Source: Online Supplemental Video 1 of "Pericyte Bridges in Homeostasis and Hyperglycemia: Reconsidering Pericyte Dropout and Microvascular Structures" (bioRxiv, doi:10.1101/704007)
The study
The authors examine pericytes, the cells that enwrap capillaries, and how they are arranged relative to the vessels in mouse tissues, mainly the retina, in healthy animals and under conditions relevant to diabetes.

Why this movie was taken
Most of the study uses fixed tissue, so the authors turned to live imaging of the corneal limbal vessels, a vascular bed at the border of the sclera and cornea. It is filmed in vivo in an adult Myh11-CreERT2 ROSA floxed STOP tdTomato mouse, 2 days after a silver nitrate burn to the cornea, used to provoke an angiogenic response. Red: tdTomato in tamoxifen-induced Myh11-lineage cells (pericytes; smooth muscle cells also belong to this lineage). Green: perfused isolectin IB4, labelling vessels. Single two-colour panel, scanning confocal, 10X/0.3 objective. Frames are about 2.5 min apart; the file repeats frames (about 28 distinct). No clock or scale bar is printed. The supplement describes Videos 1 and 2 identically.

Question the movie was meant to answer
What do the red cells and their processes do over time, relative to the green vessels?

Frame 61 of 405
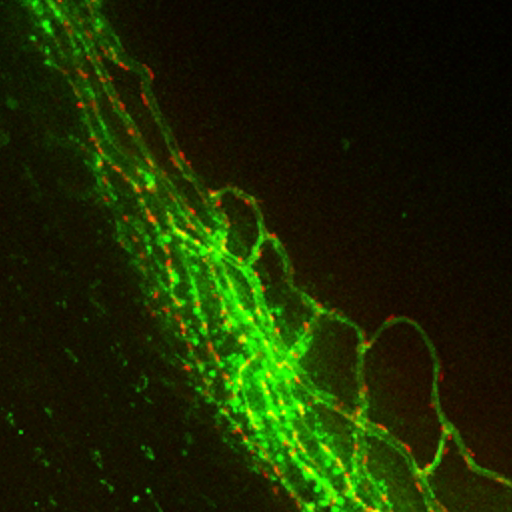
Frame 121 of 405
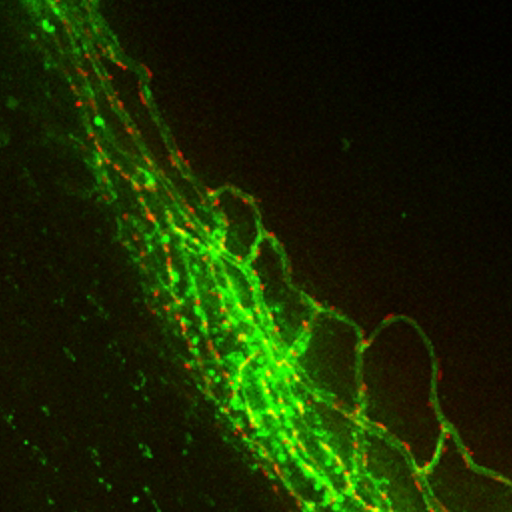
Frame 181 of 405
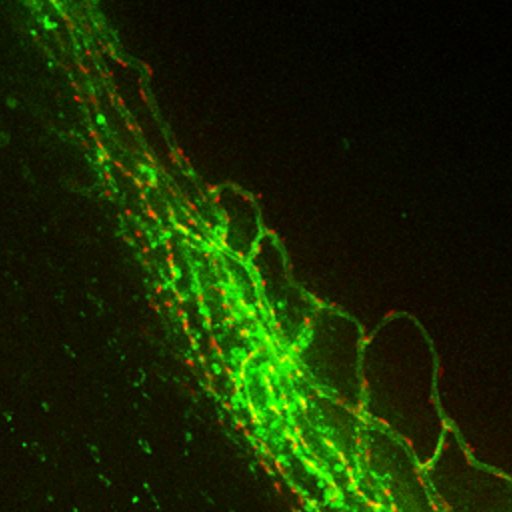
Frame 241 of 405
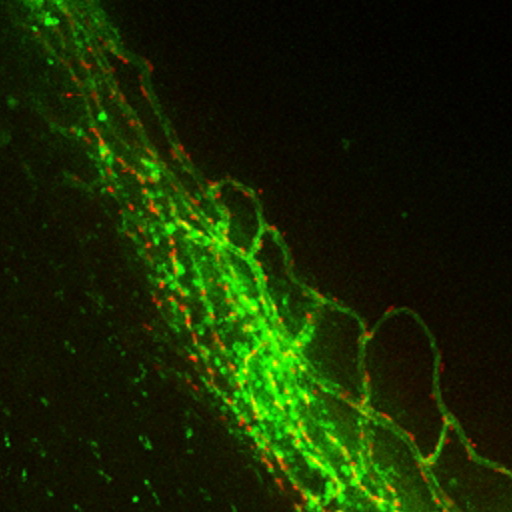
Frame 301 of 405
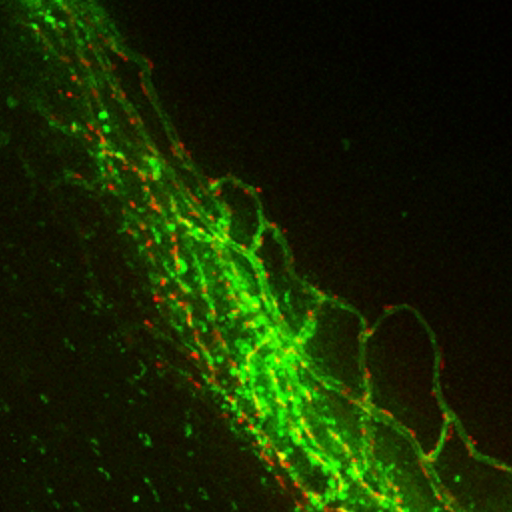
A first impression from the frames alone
A thin mural process precedes a tdTomato-positive body that comes to stand off the vessel. Frames show: a thin process clears the wall early and swells at about 22 min. By about 30 min a rounded body stands just outside the loop while the larger mural cell beside it stays put. The body later shifts along the loop and a thin process is again visible at its former site, and the loop stays closed. Inference: a soma may move along its own leading process, which would be a step toward building a pericyte bridge within an hour. A second cell emerging from behind the tube, shedding or division are alternatives.

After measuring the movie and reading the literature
Red body appears beside vessel loop, then shifts
Beside one small vessel loop in an injured mouse eye, a red body builds up where a thin red process already crossed the wall and later slides along the loop; the paper already shows this event as a cell leaving the vessel, and this single movie cannot tell that from a hidden cell coming into view.

This is one event, and the tests that would settle its cause (z-stacks, a nuclear marker, an uninjured eye) cannot be run on these files.

Myh11-lineage cells line small vessel arcades at the edge of the burned cornea. On one upper loop a thin red process crosses the outer wall from the first of 27 distinct images, well above seven control rows (35 against 5-6 grey levels). From about 20 min its site brightens, and by 30 min a round body sits just outside the green edge. Its red sum rises almost fourfold by frame 305. The mural cell beside it stays put. Within 5 min the body then steps nearly 5 px along the loop, past reference cells whose spacing hardly changes. A process is again visible where it had been, separated from the body by a dip in 4 of 5 late images, at about half its early height. The loop stays closed.

The observation therefore stands. The proposed cause, a soma moving along its own leading process, was not seen and is not excluded. The body builds up in place, with no soma travelling out from the wall and no outward motion while it swells. Against my own preference for a hidden cell, wall red falls more than any reference, the residual process dims, and the local red budget is indecisive: 0.85-0.95 late to early, within the 0.72-1.27 spread of controls. A second body on the next arcade does move out steadily, from 0 to 5 px beyond the edge, but I saw no thin process before it. Process-first thus holds for 1 of 2 measured bodies. Video 2 gave 0 clear examples by eye.

Focus weakens all such readings. In Video 2 scleral-side red spots triple, and in the main movie about 18% of end spots were much dimmer at the start. The late step past static neighbours is harder to blame on focus, and I infer real movement there. A hidden cell coming round or into the section (about 42%) and soma movement along a process (about 38%) are nearly even.

The paper already shows this event: Fig. 7B is the same loop at 0, 22 and 65 min, read as a soma migrating off vessel, and the Discussion ties it to bridge formation. Its supplementary figures are fixed tissue by their legends. The nearest other work opened, tumour pericytes in 4D, follows detachment over hours. What remains is the order of process and body in one published event.

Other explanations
1. Soma moves off the wall along its own leading process (first reader; the authors also call it soma migration), about 38%. For: body fills the process footprint after it; wall red falls more than any reference (0.65 against 0.72-0.97); process at the old site is dimmer than before; real later shift; second body emerges outward. Against: no wall soma seen to travel; no outward motion during swelling; process-first in only 1 of 2 bodies. 2. Passive depth or tilt change alone, about 12%. For: cells come into view in both movies, strongly in Video 2 (scleral-side spots 38 to 119). Against: independent step past static neighbours; limb width changes only about 1 px. 3. Shed fragment, about 5%: the body ends about as bright as the mural cell, so a small bleb is unlikely, but there is no nuclear marker. 4. Division, about 2%: the mural cell shows no rounding or split. 5. Scan-line artefact, about 1% for the whole event: the process is exactly horizontal, and the mural and junction cells are also a little wider in x than y (1.6-1.9 against 1.3-1.5, and 1.7-2.1 against 1.2-1.4 px), so some of its shape may be horizontal smear; but it stays at one tissue position for at least 8 images and control rows lack it.

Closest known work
Nearest: source preprint 10.1101/704007 (opened; Fig. 7B), the same event. What is left beyond its text: in 1 event, the process is visible before the body and again after it shifts. PMC6018425 (opened, passages): 4D intravital tumour pericytes, with processes, migration and detachment at 6-24 h; different tissue and slower sampling. PMC6045577 (opened, passages): wounded mouse cornea, NG2+ cells restricted to vessels and recruited over days; no detachment in the passages read. PMC6393549 (opened, passages): Myh11-lineage cells after corneal burn, migration from counts at days 3-21. PMC12321763 (opened, passages): review citing migration as one origin of bridges, with process-first not in the passages read. PMC11709874: opening of abstract only, not opened.

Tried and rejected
Repeated or spliced frames: 27 images, evenly spaced. Channel shift: whole-box red and green shifts differ by up to about 3 px, so I used red-to-red distances; the mural cell keeps its offset from the green ridge within about 1 px. Bleaching: red background falls 13.9 to 5.3 while the body brightens. Red conservation: my first reading (clear influx) was too strong; control windows and cells spread from 0.72 to 1.27, so the test cannot decide. One tracked arcade cell gave 3.56 and two tracks merged; these three are left out of the reference range as track failures. Residual process: the simple row test mixed in body spillover (27.6, 19.6, 9.5), so I used the column profile with its dip; my first claim that its brightness matched bleaching was wrong. Spot trackers can jump in crowded areas and serve only as a focus warning. No pixel size is printed, so distances are in pixels.

